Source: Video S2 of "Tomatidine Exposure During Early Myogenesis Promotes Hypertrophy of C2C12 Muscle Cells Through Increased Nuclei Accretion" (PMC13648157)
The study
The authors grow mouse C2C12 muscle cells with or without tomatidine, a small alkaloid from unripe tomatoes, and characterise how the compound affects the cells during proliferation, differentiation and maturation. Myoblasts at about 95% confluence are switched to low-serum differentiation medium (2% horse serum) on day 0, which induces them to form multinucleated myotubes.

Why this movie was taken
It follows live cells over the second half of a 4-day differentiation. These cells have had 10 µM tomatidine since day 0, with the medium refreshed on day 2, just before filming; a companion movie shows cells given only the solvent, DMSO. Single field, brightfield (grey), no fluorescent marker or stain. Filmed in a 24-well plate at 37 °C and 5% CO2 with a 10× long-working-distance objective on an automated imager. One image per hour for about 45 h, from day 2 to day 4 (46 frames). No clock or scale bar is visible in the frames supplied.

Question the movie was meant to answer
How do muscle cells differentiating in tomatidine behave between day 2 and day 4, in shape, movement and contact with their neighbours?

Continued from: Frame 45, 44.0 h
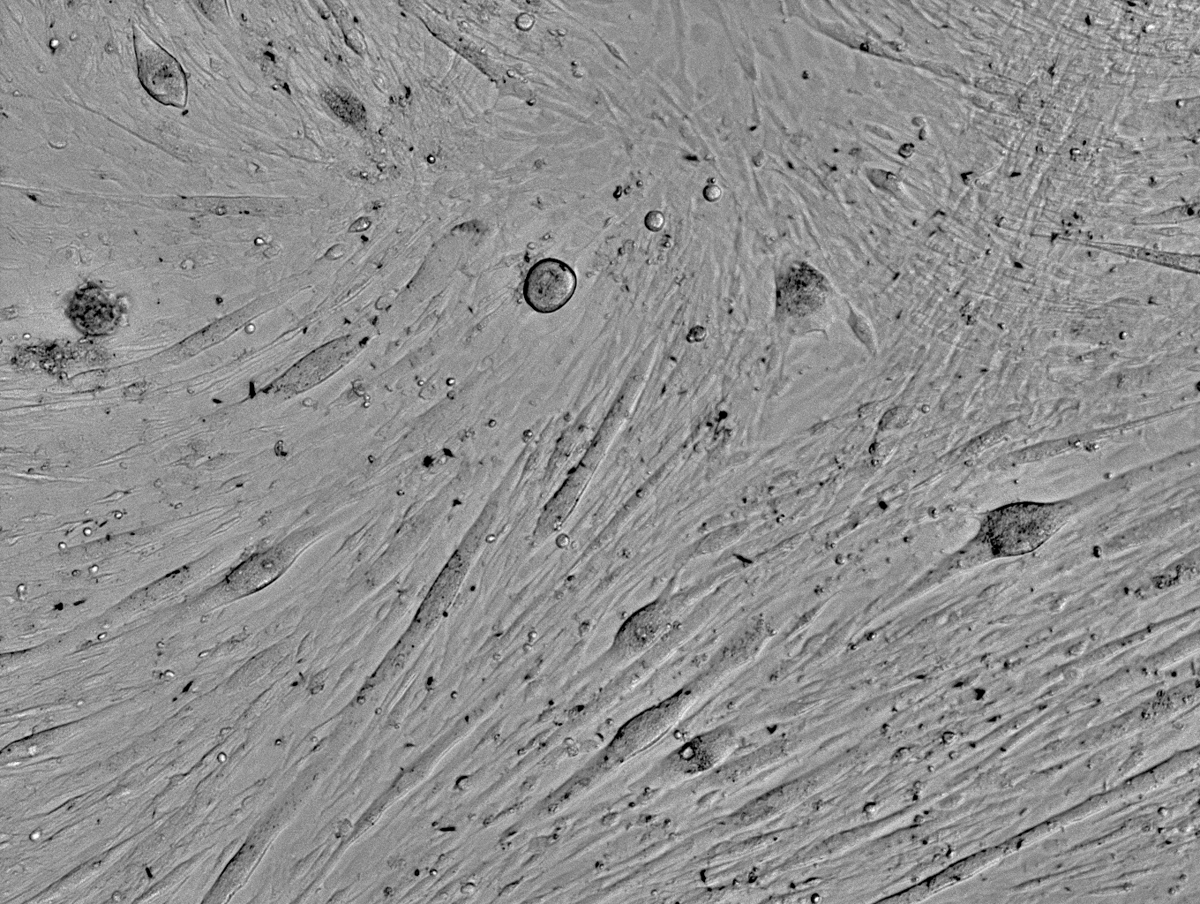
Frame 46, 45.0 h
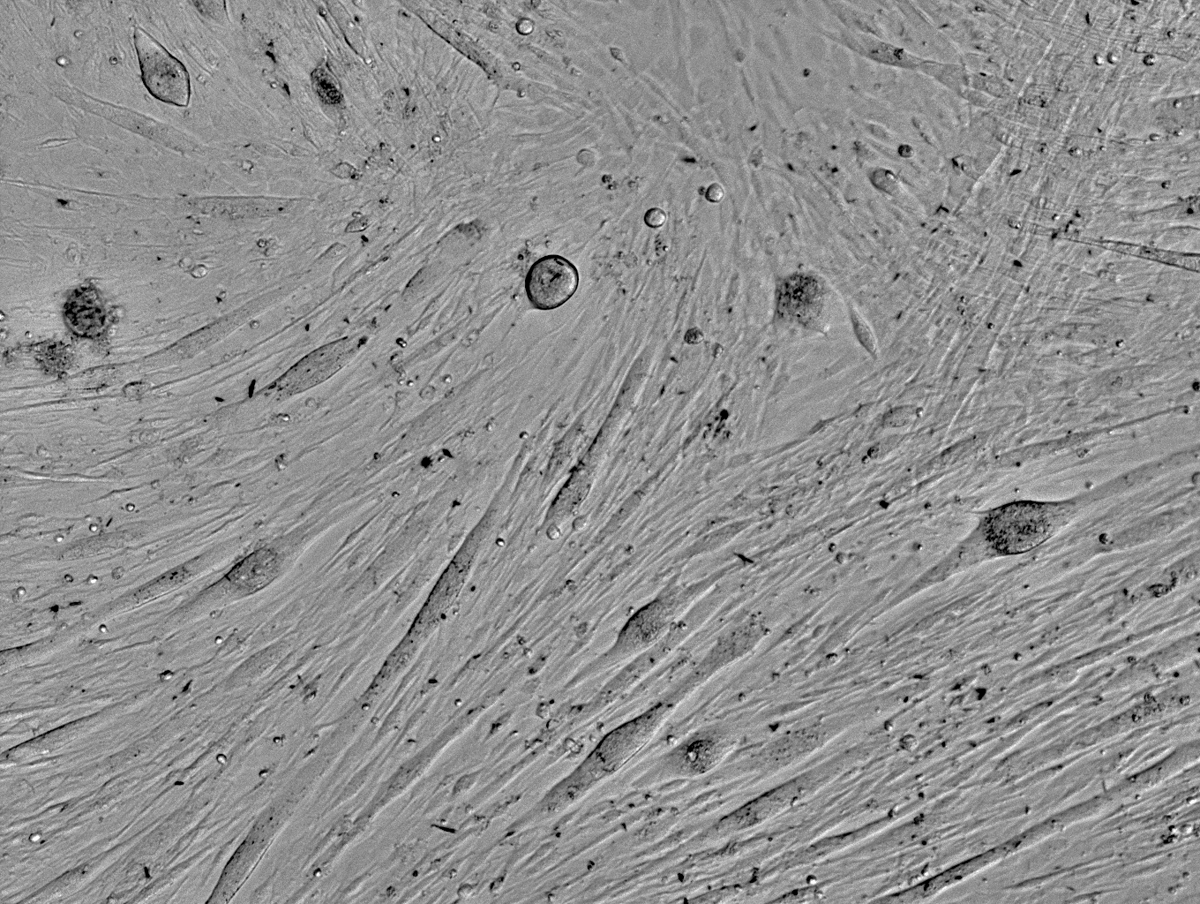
Living cells are still adjusting tension and adhesion at day 4, within a sheet that stays attached. In the lower centre, a thick spindle shifts its bulk along the stream and broadens, still tapering at both ends; sliding or contents flowing within one cell would look alike. Near the top left, a granular oval becomes smaller and darker within the hour, probably by contracting, though early death is possible. The fan's sphere and the right-hand fusion candidate hold their shapes, so neither respreading nor merger is supported.

At the left edge, the older dead remnant gathers from a flat streak into a compact clump, more likely moved passively by neighbouring cells or fluid than contracting itself.

Overall, most cells keep their alignment while some move, contract and respread, long putative myotubes persist, and two cells probably die. Fusion remains unproven, and tomatidine's part needs the DMSO movie.

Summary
Serum-starved C2C12 cells align, keep contact and fuse, while actomyosin tension works against their end adhesions. At 0 h the culture was already a confluent sheet of aligned streams with probable young myotubes. Over the first 10 h, individual cells still travelled within the streams, one reversing direction, and broad straps became more distinct. From about 7 h, and more widely by 16 to 20 h, elongated cells pulled into granular spindles, ovals or spheres, probably as tension overcame weakened anchorage. Several re-extended: a fan strap by 20 h, a patch cell by 22 to 23 h, and the lower-centre sphere by 38 h. Two neighbouring left-edge cells probably died: one broke into beads from 26 to 29 h and collapsed by 30 h, the other was a dark blebbed sphere at 31 h; neither tore the sheet. Possible fusions appeared at 34 to 35 h and, more strongly, at 36 to 41 h, when the edge between two cells disappeared, but neither is proven. At 45 h the sheet remained attached and aligned, with long putative myotubes beside contracted cells.

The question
The movie answers this partly. In tomatidine, most cells stay elongated, aligned and attached throughout (0 to 45 h); a local alignment index is 0.89 at both ends, against 0.31 for a scrambled image. Shape is dynamic: long straps persist and some thicken, while others contract and sometimes respread (16 to 23, 28 to 30, 33 to 38 h). Movement is mainly along streams, including gliding and reversal (1 to 16 h), with abrupt recoil at 38 h. Contact with neighbours is maintained across the sheet, but individual cells lose end anchorage, and possible mergers occur at 34 to 41 h. In the DMSO companion movie the sheet also stays aligned, a long strap retracts at one end by about 25 h, a flat cell rounds up by 31 h, and contracted granular bodies remain at 45 h. Contraction, rounding and end release are therefore not peculiar to tomatidine; one field of each cannot compare how often they occur. Elsewhere, 1 µM tomatidine enlarged mature C2C12 myotubes over 48 h through mTORC1 (PMC4031541), but strap thickening here cannot be assigned to that. Fusion, maturation and contractile function cannot be established without nuclear, membrane or sarcomere markers.

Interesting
1. *Rounding is often reversible.* The lower-centre sphere repeatedly put out and withdrew a tip, first at 17 to 18 h, before respreading by 38 h. Adhesion may fluctuate against tension. I am confident of the behaviour, less so of its cause. In primary myoblasts, blocking myosin II with blebbistatin reduced alignment and fusion (PMC13594122). Imaging paxillin and myosin while using it, in tomatidine and DMSO, would test the idea here.

2. *Two neighbouring cells collapse about an hour apart.* They pass through similar clear-blister stages, at 31 and 33 h, although the first was already fragmenting about four hours earlier. A shared local stress or a signal from the first death is possible, but so is coincidence. Death is likely; linkage is a guess. Caspase and membrane-permeability dyes, with spatial statistics over many fields, would test it.

3. *A granular cell travels both ways along one stream.* Neighbours may set its axis while its own polarity sets its direction. The first reversal is clear; the mechanism is probable. Sparse labelling, faster imaging and micropatterned grooves would test guidance, and a nuclear label would show whether the traveller is mononucleated.

